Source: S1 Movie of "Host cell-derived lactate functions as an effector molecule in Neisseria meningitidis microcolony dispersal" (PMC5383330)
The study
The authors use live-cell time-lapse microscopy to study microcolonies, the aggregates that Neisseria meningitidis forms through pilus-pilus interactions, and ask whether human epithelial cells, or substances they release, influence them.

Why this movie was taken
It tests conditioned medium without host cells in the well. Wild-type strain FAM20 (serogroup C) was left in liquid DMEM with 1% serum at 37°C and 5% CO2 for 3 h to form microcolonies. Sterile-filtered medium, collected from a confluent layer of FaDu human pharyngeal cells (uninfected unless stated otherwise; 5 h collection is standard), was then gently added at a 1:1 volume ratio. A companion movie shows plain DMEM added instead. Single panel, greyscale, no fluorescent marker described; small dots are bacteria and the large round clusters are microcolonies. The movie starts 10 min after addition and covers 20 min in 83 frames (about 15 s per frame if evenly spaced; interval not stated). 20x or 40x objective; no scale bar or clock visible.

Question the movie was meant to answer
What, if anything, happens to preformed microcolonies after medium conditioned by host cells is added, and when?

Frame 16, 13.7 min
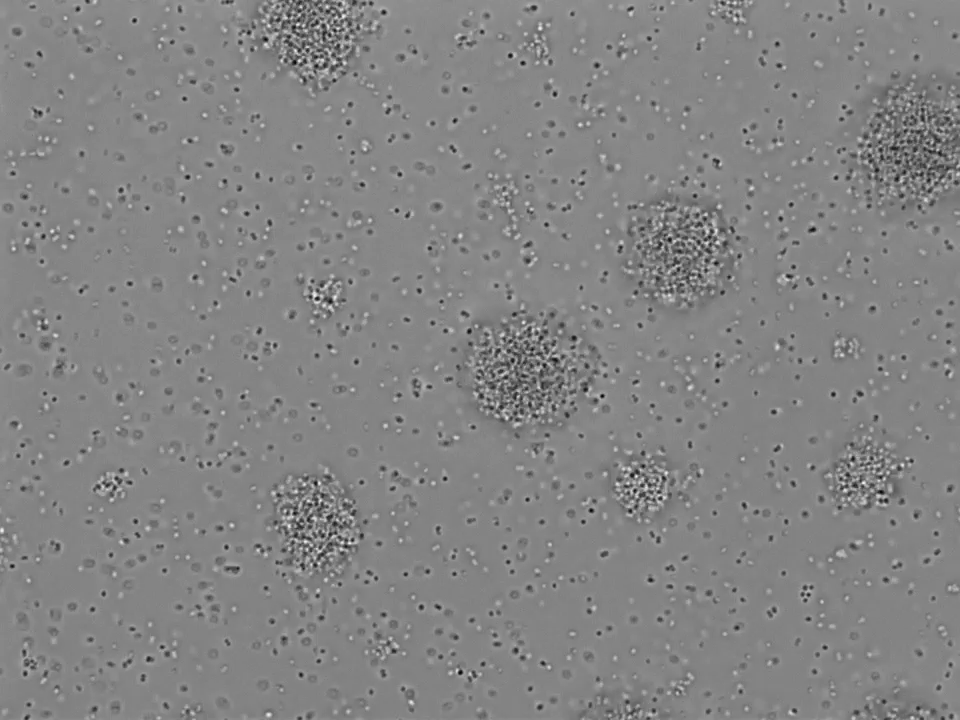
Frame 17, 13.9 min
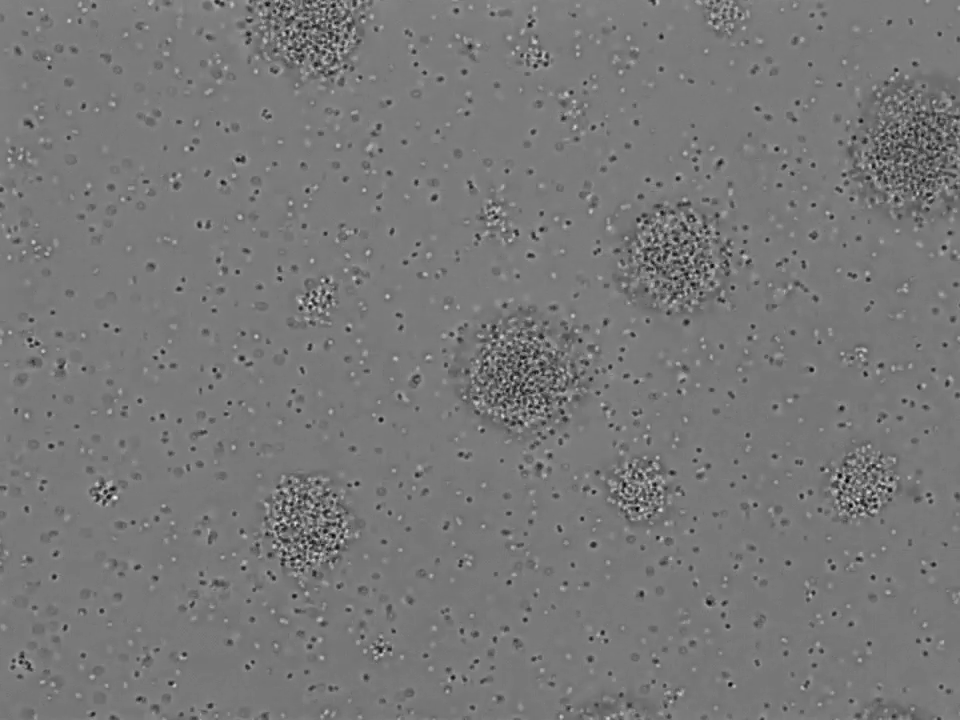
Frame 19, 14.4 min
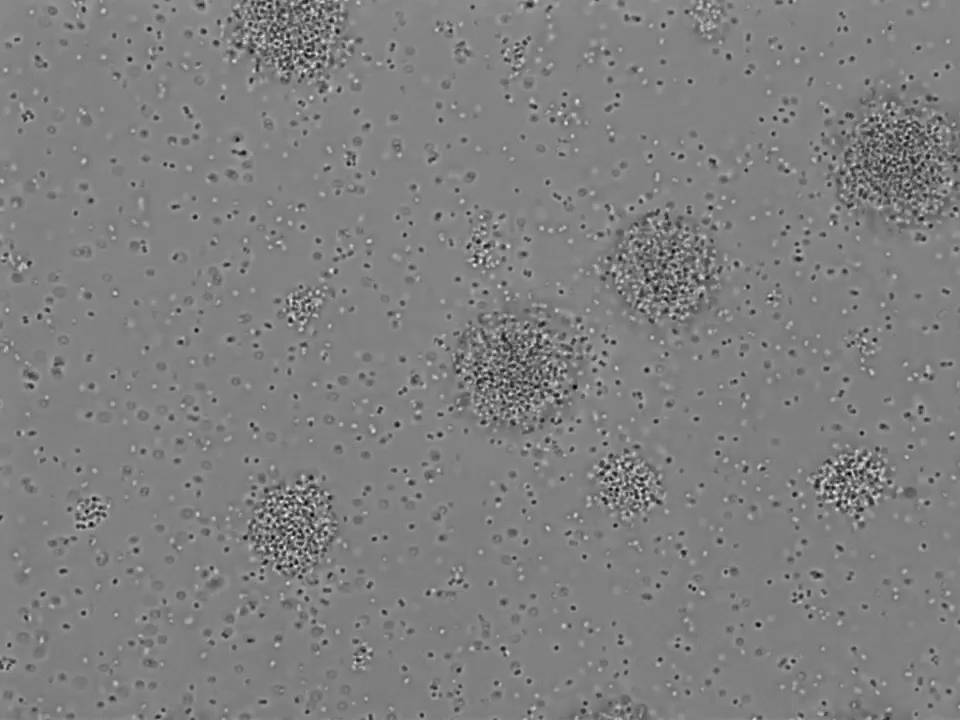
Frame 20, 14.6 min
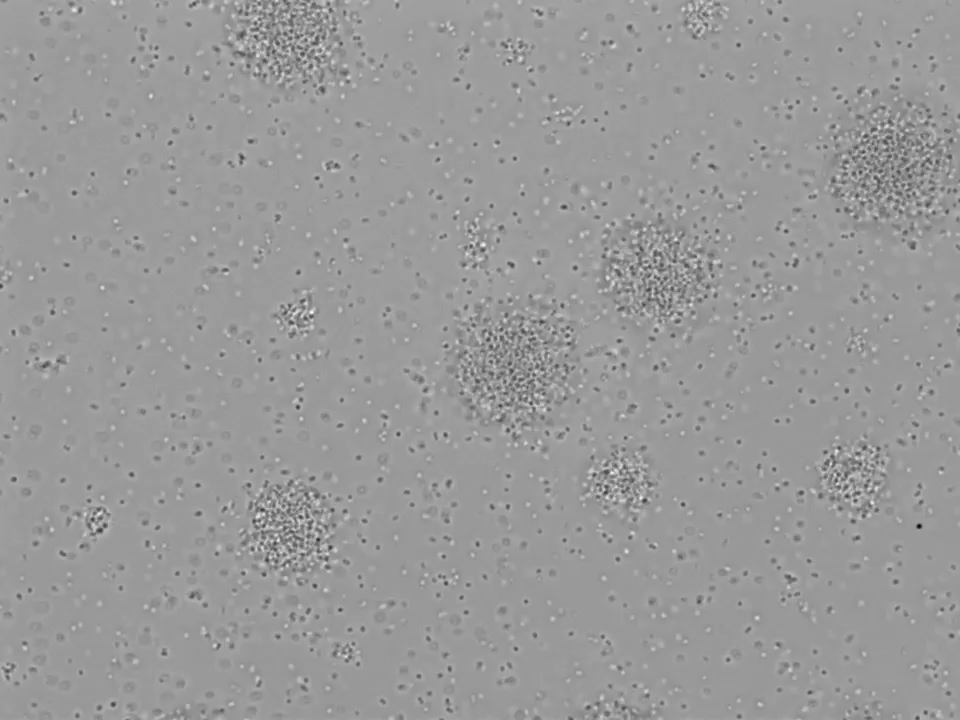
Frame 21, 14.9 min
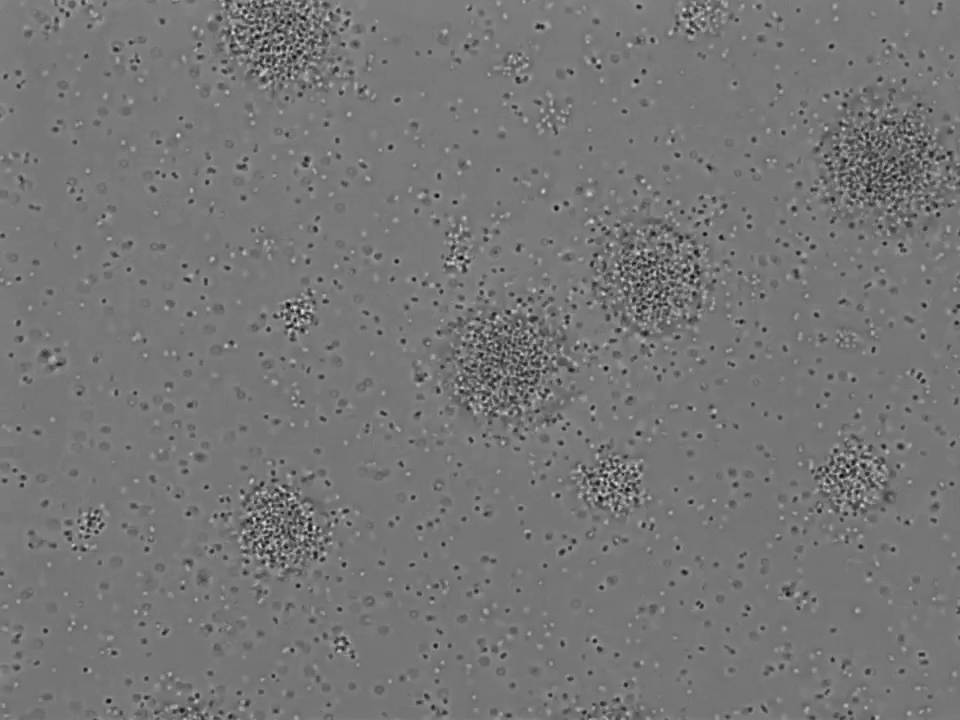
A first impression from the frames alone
Two loosening aggregates approach each other, apparently faster as the gap closes, and merge during dispersal. Seen: by eye on the contact sheets, the centre separation changes little from 10 to about 12 min and shrinks slowly to about 14.5 min. It then falls to roughly half or less by 16.6 min, with each step seeming larger than the last. The two move in opposite directions along the line joining them. The central and farther medium-sized aggregates hardly move along that axis, and the upper neighbour stays about as far from the central one. By about 18.5 min the pair forms one broad, rounder cloud. Inference: convergent flow would have to be very local to do this. Pilus-mediated pulling through overlapping fringes could instead persist at the start of dispersal. Retraction might then both free surface cells and pull aggregates together, which would weaken the notes' view that flow did this and that dispersing cells simply lost adhesiveness.

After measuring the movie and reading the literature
Two loosening bacterial clumps drift together and overlap
In one event, a small meningococcal clump moved quickly towards a loosening neighbour and overlapped it, but clumps in plain medium travel and merge at least as fast, so the event gives no evidence that dispersal pulls clumps together; its cause is untested.

The decisive test could not be run. Free cells cannot be followed at 15-s intervals (a check failed even on visible aggregates), and there is no mutant, bead or height information. What follows is one event in one treated movie, compared with two mergers in one control movie. The motion is seen; its cause is inferred.

Meningococcal microcolonies are held together by type IV pili, and conditioned medium makes them fall apart. The first reader saw a smaller aggregate (M1) and the upper neighbour (U) of the central colony (C) move together as this began, and proposed that pilus retraction still pulled clumps together while freeing cells.

The approach is real. Separation falls from 238 px at frame 15 to 114 (or 102 by the simpler tracker) at frame 28 (by eye). It is a step in speed, about 3 and then 17 px per frame, rather than steady acceleration, and only M1 changes speed. C and U had also approached each other earlier.

The control weakens the interpretation. With plain medium and no dispersal, 2 of 2 close approaches end in merger. Clumps travel up to about 28 px per frame far from a partner. In both control mergers, the last 24-29 px (about 4 um) closes in a single frame of 38-40 px, and the pair then rounds up. Published gonococcal work describes such pull and rounding. The treated pair is fast from about 11-18 um away, passes the capture gap at 13-18 px per frame and nearly stalls on contact. U shows no matching response.

I favour local drift or flow followed by weak capture or mere overlap in projection, at about 55%. Against this, a flow fitted to other clumps does not predict M1's motion, so the flow would have to be local and is not observed, and M1 did turn towards U. Pilus pulling (about 20%) and bridging through loose fringes (about 15%) are not excluded. I withdraw one argument: C and U failing to fuse says nothing, because they stayed 34-56 px apart, and a control pair came to 36 px without fusing.

The source paper does not describe the event; Fig 2C shows only its aftermath. The need for PilT in lactate-induced dispersal was published in 2021. Slow contact during dispersal may be new, but from one pair it is a weak lead. Many contacts at about 1 s per frame, with z-stacks and two colours, would test it.

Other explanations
1. Pilus-mediated pulling persisting as dispersal starts (first reader; ~20%). For: local, directed along the joining line, M1 turns to U; gonococcal aggregates with edges ~8 um apart have been seen to attract (PMC4565587); PilT is needed for lactate-induced dispersal (PMC8445170). Against: onset at ~11-18 um; U shows no response; no snap at contact. Not excluded.
2. Bridging through the loosened fringes of U and C (~15%). For: fringes visible by frames 22-24; fitted radius of U grows from 57 to 82 by frame 24. Against: U-M1 valley only 0.25 and 0.10 of the peak in frames 22 and 24.
3. Field-wide convergent flow (<5%): affine prediction fails, and linear convergence would slow as the gap shrinks.
4. Overlap only, at different heights: included in the best explanation's second half; untested.
5. Tracking artefact (<5%): seen by eye, and mean-shift and joint fit agree within ~12 px to frame 28. In the joint fit U's and M1's radii reach their upper bounds (U from frame 27, M1 from 31 in most frames), so late values are less certain.

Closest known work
Nearest: PMC4565587 (opened at passages): gonococcal microcolonies within pilus reach are actively pulled together and merge; its Fig 6 pair, edges ~8 um apart, waits and then attracts. Same: approach and merging. Differs: gonococcus, no dispersal.
PMC6224386 (opened at passages): merging gonococcal microcolonies show a first rapid pull lasting seconds, then bridge closure and rounding. Resembles the 2 control mergers; the treated pair lacks the rapid phase.
PMC8445170 (opened at passages): lactate-induced meningococcal dispersal needs PilT retraction, so that half of the reader's idea is published. Passages read do not mention aggregates pulling together.
PMC5383330 (source, opened): reports the dispersal itself.
PMC8132470 and PMC4449605: listed only, not opened; the latter's abstract gives meningococcal twitching at ~1.6 um/s.
Left as possibly new: slower contact between aggregates already dispersing, n = 1.

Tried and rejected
Cross-correlation of free cells for local flow: no usable peak in most frames and it failed on visible aggregates, so it is no evidence. Affine flow from other clumps: poor in frames 15-22 (y rms 5.7 px/frame), usable in y in 22-28. Clump L at the left edge unreliably tracked; discounted, although it stayed in the fit. Threshold segmentation fuses C and U by frame 21. Rejected on re-check: 'C and U fail to fuse, so capture is lost' (gap 34-56 px from frame 19; control R-T reached 36 px unfused). Also rejected: 'E was not captured by C' as evidence, since E's height and gap are unknown.

